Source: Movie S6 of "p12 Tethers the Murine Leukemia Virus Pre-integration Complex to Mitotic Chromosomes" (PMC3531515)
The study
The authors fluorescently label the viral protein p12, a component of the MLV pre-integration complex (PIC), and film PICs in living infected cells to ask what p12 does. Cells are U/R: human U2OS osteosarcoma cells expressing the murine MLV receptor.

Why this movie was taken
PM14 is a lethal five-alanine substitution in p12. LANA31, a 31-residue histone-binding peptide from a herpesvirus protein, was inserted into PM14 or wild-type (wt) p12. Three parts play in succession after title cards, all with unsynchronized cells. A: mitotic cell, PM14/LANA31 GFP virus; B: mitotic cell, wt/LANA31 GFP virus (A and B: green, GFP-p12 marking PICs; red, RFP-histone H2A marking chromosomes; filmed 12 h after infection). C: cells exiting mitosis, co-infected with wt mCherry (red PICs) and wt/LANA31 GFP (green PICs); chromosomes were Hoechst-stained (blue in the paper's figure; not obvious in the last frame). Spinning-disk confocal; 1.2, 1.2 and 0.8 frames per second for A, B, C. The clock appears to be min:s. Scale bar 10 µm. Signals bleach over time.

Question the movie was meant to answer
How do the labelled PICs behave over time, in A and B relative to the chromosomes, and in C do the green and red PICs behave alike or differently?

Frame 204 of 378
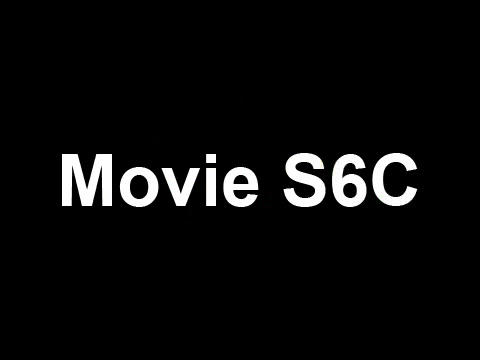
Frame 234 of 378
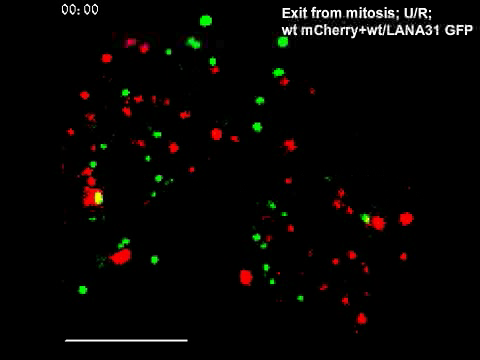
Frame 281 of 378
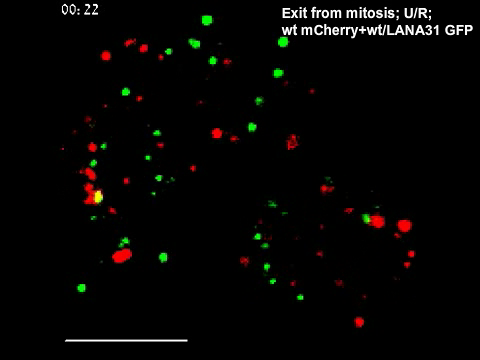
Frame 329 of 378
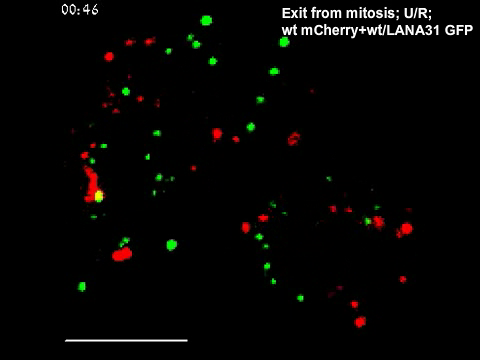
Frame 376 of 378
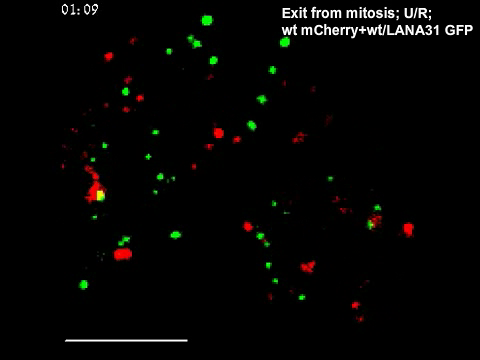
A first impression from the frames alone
Held LANA31 PICs may outline the rim of each daughter's chromatin or nucleus, not just a one-sided band. Seen: in the lower daughter, besides the seven-PIC band, static GFP-p12 complexes also sit on the upper and far sides of the area where small wt PICs come and go. In the other daughter, GFP-p12 complexes can be joined into an elongated outline, about 5 by 12 µm, with members on both long sides and at both ends. Inference: LANA31 PICs could be held on the surface of the compact chromatin, beneath the re-forming envelope, while released wt PICs move inside or across it. This would extend the edge bias seen in A and B into mitotic exit. The outlines are drawn by eye with no chromatin signal, so chance arrangement is possible.

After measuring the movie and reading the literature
Held viral complexes: no general nuclear rim pattern
Laying the DNA picture printed in the paper over the movie shows immobile LANA31-tagged virus complexes near the edge of one daughter nucleus (8 of 10 within 1 µm) but scattered, some deep inside, in the other (6 of 16), so a rule that they are held at the rim of each nucleus is not supported.

The tests this claim most needs, depth in z and a lamin marker in more than one field, cannot be run: LANA31 at mitotic exit was filmed in one field only. What follows rests on two nuclei and hand-traced outlines.

LANA31 gives the viral complex a histone-binding hook. Are hooked complexes held at the edge of each new nucleus while ordinary ones roam inside? The first reader drew outlines without chromatin. Fig. 6F supplies it for the same field, and I registered it to the movie on shared GFP spots, with rms error below 0.1 µm.

In the lower daughter, 8 of 10 held complexes lie within 1 µm of the edge of a round 11 µm nucleus, on several sides. Their mean depth is half that of random positions inside (p=0.0055), and shallower than wild-type complexes in the same nucleus (p=0.0017). The result is fragile: it fades to p=0.08-0.28 if spots could equally lie just outside the outline, and to 0.10 under plausible tracing errors.

The upper daughter does not repeat it: 6 of 16 within 1 µm, two spots 4-5 µm deep, depth indistinguishable from uniform (p=0.23). The reader's oval can be drawn, but one side crosses the middle of a lobed nucleus. The chain might follow a fold; that idea is post hoc and weak (p=0.06). Nor are the two nuclei proven different (p=0.11), and pooled they lean towards the edge (p=0.016), so a weak bias remains possible.

The supposed link to mitosis fails: none of six mitotic clips, two with LANA31, shows an edge bias that survives a change of cutoff. The nuclei also have dark nucleolus-like holes, so "compact chromatin" is the wrong picture.

Most spots drift with their own nucleus's group (p=5.5e-5), fitting complexes carried by it, but a few deviate. Six motionless GFP spots lie outside both nuclei and persistent wild-type spots also sit at the upper nucleus's border, so neither immobility nor an edge position alone proves chromatin tethering.

The simplest account, inferred, is that the hook keeps complexes where they attached. The paper reports that LANA31 complexes stay motionless at exit and prints their positions over Hoechst without, in the passages read, measuring depth. Full LANA bodies do form a peripheral ring after division, so a rim would have precedent. Many nuclei in 3D with lamin would settle it.

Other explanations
1. Rim retention at envelope reassembly (about 15%). For: lower nucleus, 8/10. Post hoc, seven of nine spots near one lobe of the upper nucleus lie within 1 µm of its hand-drawn border, beside a dim Hoechst gap. Spots on the upper or lower nuclear cap could project inward. Against: upper nucleus 6/16, p=0.23; the lobe test gives p=0.06, moving to 0.12-0.38 with other outlines and 0.083 against wt PICs.

2. Some edge spots are cytoplasmic or glass-stuck particles beside or under the nucleus (about 15%). For: six static GFP spots lie outside both nuclei, the paper describes immobile virions on glass, and most persistent wt (red) spots near the upper nucleus also sit at or just outside its border (9 of 13 between 0.8 µm outside and 0.5 µm inside). Against: most lower spots drift as a group, while the outside spots do not share one drift (x sd 1.35 px against 0.38). Drift does not settle it, since four of the six outside spots moved 0.14-0.27 µm.

3. Edge bias inherited from mitosis. Not supported in the clips measured. The mitotic test is crude: H2A masks are narrow and yellow spots can push the mask outward.

4. Display or splice artefact: rejected. Repeated frames and title cards were removed and the spots match the printed figure.

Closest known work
Nearest: PMC6364946 (opened, passages): RFP-LANA nuclear bodies lie at the periphery of metaphase chromosomes and within 20 min re-form a ring along the nuclear periphery. Same tether family and the same proposed pattern; differs in using full LANA/KSHV bodies that need LANA oligomerization, not a 31-residue peptide on an MLV PIC. What would be left as new is a rim pattern for LANA31-tagged MLV PICs; 1 of 2 nuclei shows it.
PMC3531515 (source, opened): reports the immobility at exit; no radial map.
PMC1857702 (opened, passages): LANA foci at heterochromatin borders in interphase, apparently random binding on metaphase chromosomes; full-length protein.
PMC6021111 (opened, passages): p12 with an added strong histone-binding sequence stays on chromatin in mitosis and interphase, p12_M63I only in mitosis; same retention logic, no rim result in passages read.
PMC6116279 (opened, passages): model for p12 release after mitosis.
PMC12125541 (opened, passages): foamy virus Gag tethering in mitosis and integration into lamina-type chromatin; another virus, sequence data.
PMC2978732 (opened, passages): p12 adjacent to or imbedded in mitotic chromosomes.
PMC4650138 (opened, passages): MLV cores in mitotic cells; no rim result in passages read.

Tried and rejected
Movie blue channel as a Hoechst remnant: only compression colour around spots. Automatic detection in S6A/B with the median image failed for B; redone. An earlier pass suggested wt PICs in S4A lie deeper than random; with a stricter mask cutoff they do not differ (p=0.69), so I claim only "not shallow". S4D and S4G: too few static spots on chromatin (1 and 3) to test wt exit. Persistent wt spots as a same-nucleus control: 1-2 in the lower nucleus, too few to test. Lobe of the upper nucleus as a separate body: post hoc, p=0.06, only 30% power for a half-rim pattern. Mobile wt PICs are sparse over that lobe (0.66 against 3.07 detections/µm2), but focus, folding and excluded bright red areas were not separated.

